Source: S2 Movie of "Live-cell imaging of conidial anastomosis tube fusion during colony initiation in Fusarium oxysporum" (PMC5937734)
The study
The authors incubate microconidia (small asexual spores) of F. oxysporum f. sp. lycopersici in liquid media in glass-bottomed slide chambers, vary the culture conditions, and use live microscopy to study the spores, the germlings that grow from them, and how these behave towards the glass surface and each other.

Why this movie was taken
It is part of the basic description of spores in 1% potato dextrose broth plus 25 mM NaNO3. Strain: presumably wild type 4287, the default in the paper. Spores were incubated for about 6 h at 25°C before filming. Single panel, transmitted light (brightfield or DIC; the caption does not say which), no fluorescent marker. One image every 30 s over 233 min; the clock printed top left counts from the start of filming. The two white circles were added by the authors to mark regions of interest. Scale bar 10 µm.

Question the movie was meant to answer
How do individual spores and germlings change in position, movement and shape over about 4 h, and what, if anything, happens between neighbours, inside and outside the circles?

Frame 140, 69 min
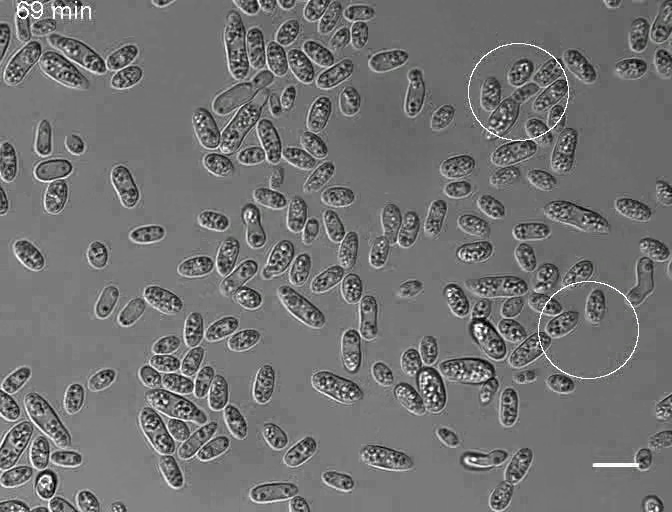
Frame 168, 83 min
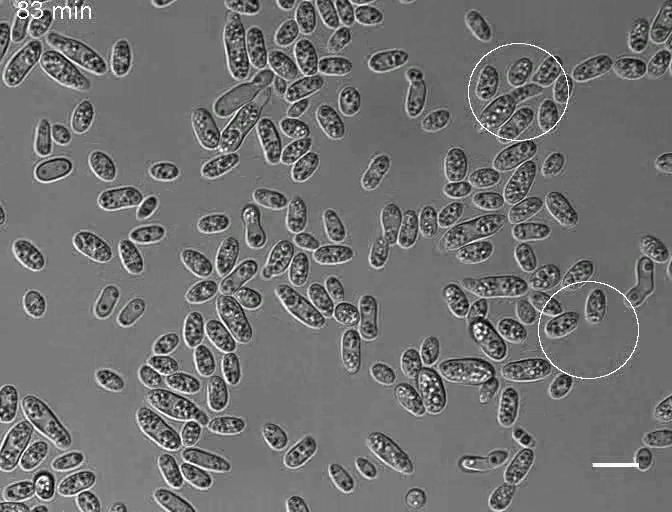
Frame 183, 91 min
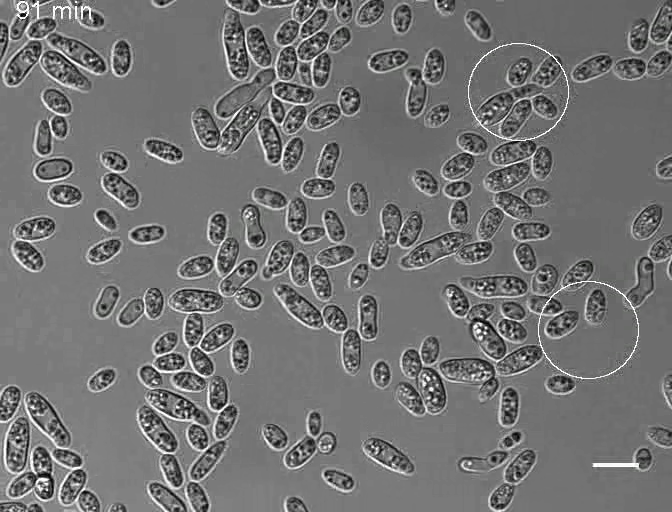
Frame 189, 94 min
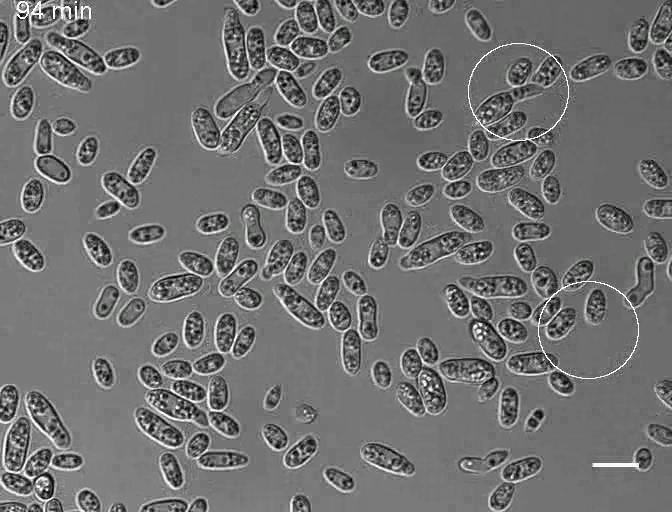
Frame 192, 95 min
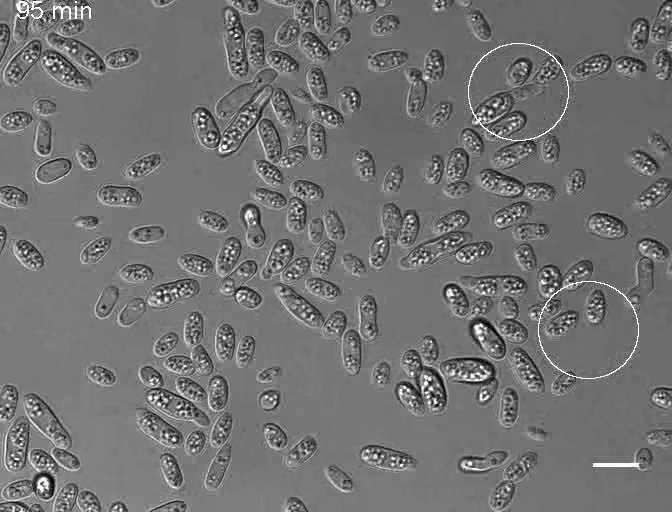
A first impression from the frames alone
An unmarked hub forms in sequence: one cell makes a bulb, then neighbours' tapered ends converge on it. The granular cell carries a small bulb by about 66-69 min, and the bulb is distinct and dark by 131 min. The long conidium tapers at the facing end from about 100-120 min, and its tip lies at the bulb by about 146-153 min. The small oval spore also draws out a beak on the hub side from about 140-153 min. The order (one emitter, later responders) and the number of partners suggest chemotropic convergence on an early germinating cell. The authors did not circle it. Crowding could place tips together, and fusion is not visible.

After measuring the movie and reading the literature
Staggered sprouting beside one early germinating spore
In one crowded patch of fungal spores, three cells sprouted one after another, but only one of three neighbours of the first sprout grew its tip to it, so one spore drawing in its neighbours is not shown.

First, what could not be tested: no stain, stack, mutant or fusion marker exists for this movie, so signalling and fusion are untested. The one field-wide test of direction was a weak null.

The cluster lies left of centre, outside both circles. Three of its four cells grow in sequence. A plump granular cell stands upright until about frame 60, then lies down and exposes a small bulb at 31-35 min, earlier than the first reader said; it may have formed before. The facing tip of a long conidium advances from about 60-70 min and meets the bulb between 110 and 150 min. A small oval spore grows a beak that is visible from about 125 min. The conidium's far end stays within 1 px, and drift is under 2 px.

Convergence on the bulb holds for one of three neighbours. The long conidium is straight, and its axis pointed at the bulb site before the bulb was visible (-1.4 degrees, reading error about 12 degrees), so it never had to turn. The oval's beak points 77 degrees away from the bulb (60 to 94). The two-lobed cell shows no new outgrowth; the bulb swells up to it.

One result goes against a purely passive reading. The beak aims straight at the long conidium's side and lies against it by frames 345-376, helped by the conidium's swing. The long conidium also extended the pole facing the bulb, over a gap of 3-4 um. Both fit ordinary pairwise homing, tip to tip and tip to side, which the paper describes.

Later the long tip passes below the bulb, and its body swings and lifts out of focus from about 194 min. I infer a push from continued growth; the paper reports germlings displaced during fusion (S7).

Elsewhere in the field at least six outgrowths run into open space by eye. Emerging poles were nearer a neighbour in 9, farther in 12 and tied in 9 of 30; in 17 cleaner cases, 5, 8 and 4. The masks leak and the subset was chosen afterwards, so this excludes little.

The source reports multi-germling fusion (Fig 8J) and germ tubes before fusion (Fig 3B), but not this cluster or its order. Neurospora work proposes lone emitters, not ordered hubs.

My reading: asynchronous germination in a crowd is slightly favoured over ordinary pairwise homing. A hub drawn to one early cell is not supported by this single cluster.

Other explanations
(a) Ordinary pairwise conidial anastomosis tube (CAT) homing, about 38%: bulb with long conidium tip, and oval beak with the long conidium's side (tip-to-side is a type the paper lists). For: facing poles, beak aim at the flank, contact time, distance, fusion-inducing medium. Against: no curving of the long tip, axis preset, tip slides past, fusion not visible.
(b) Hub, one emitter and several responders, about 7%: for, order of onsets; against, only 1 of 3 neighbours reaches the bulb.
(c) Focus or overlap artefact giving apparent growth, about 3%: against, flat tail control beside advancing tips. Refocusing near frame 190 changes granule contrast. Contact at different heights remains open.
(d) Anything else, about 2%.
Field test, needed for any directional claim: weak null. Emerging pole nearer a neighbour in 9, opposite in 12, tied in 9 of 30 (p = 0.66); limited to 17 outgrowths with masks I judged clean by eye, 5 against 8 with 4 ties (p = 0.58). This subset was picked after seeing the results, is small, and measures nearest body, not nearest outgrowth, so it excludes neither (a) nor (b).

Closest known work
PMC5937734 (source, opened in part): nearest. Same movie, organism and medium; reports multi-germling fusion, tip-to-side contacts, one-sided CATs and displacement. Left as new: only the order and geometry of this one cluster.
PMC13075794 (opened, passages): Neurospora EOP-1 oscillates in isolated germlings, and the authors propose lone cells emit signals before a partner answers. Same idea of an emitter, but molecular and in another fungus; no ordered hub in the passages read.
PMC6455062 (opened, passages): review of germling communication; no ordered hub in the passages read.
PMC8780837, PMC8306183 (search openings only, not opened): calcium and fusion in F. oxysporum; germ tube versus CAT in Colletotrichum.

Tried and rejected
Automated field census: a check failed (own-cell pixels gave a floor of about 7 px), a check missed many cells, a check leaks in several panels; the clean subset in a check is small and post hoc. Edge tracking of the long tip after frame 225 was rejected (locked on the bulb halo). My first reading that the beak had no target was wrong: it aims at the long conidium's flank. Repeated frames and gross drift ruled out.

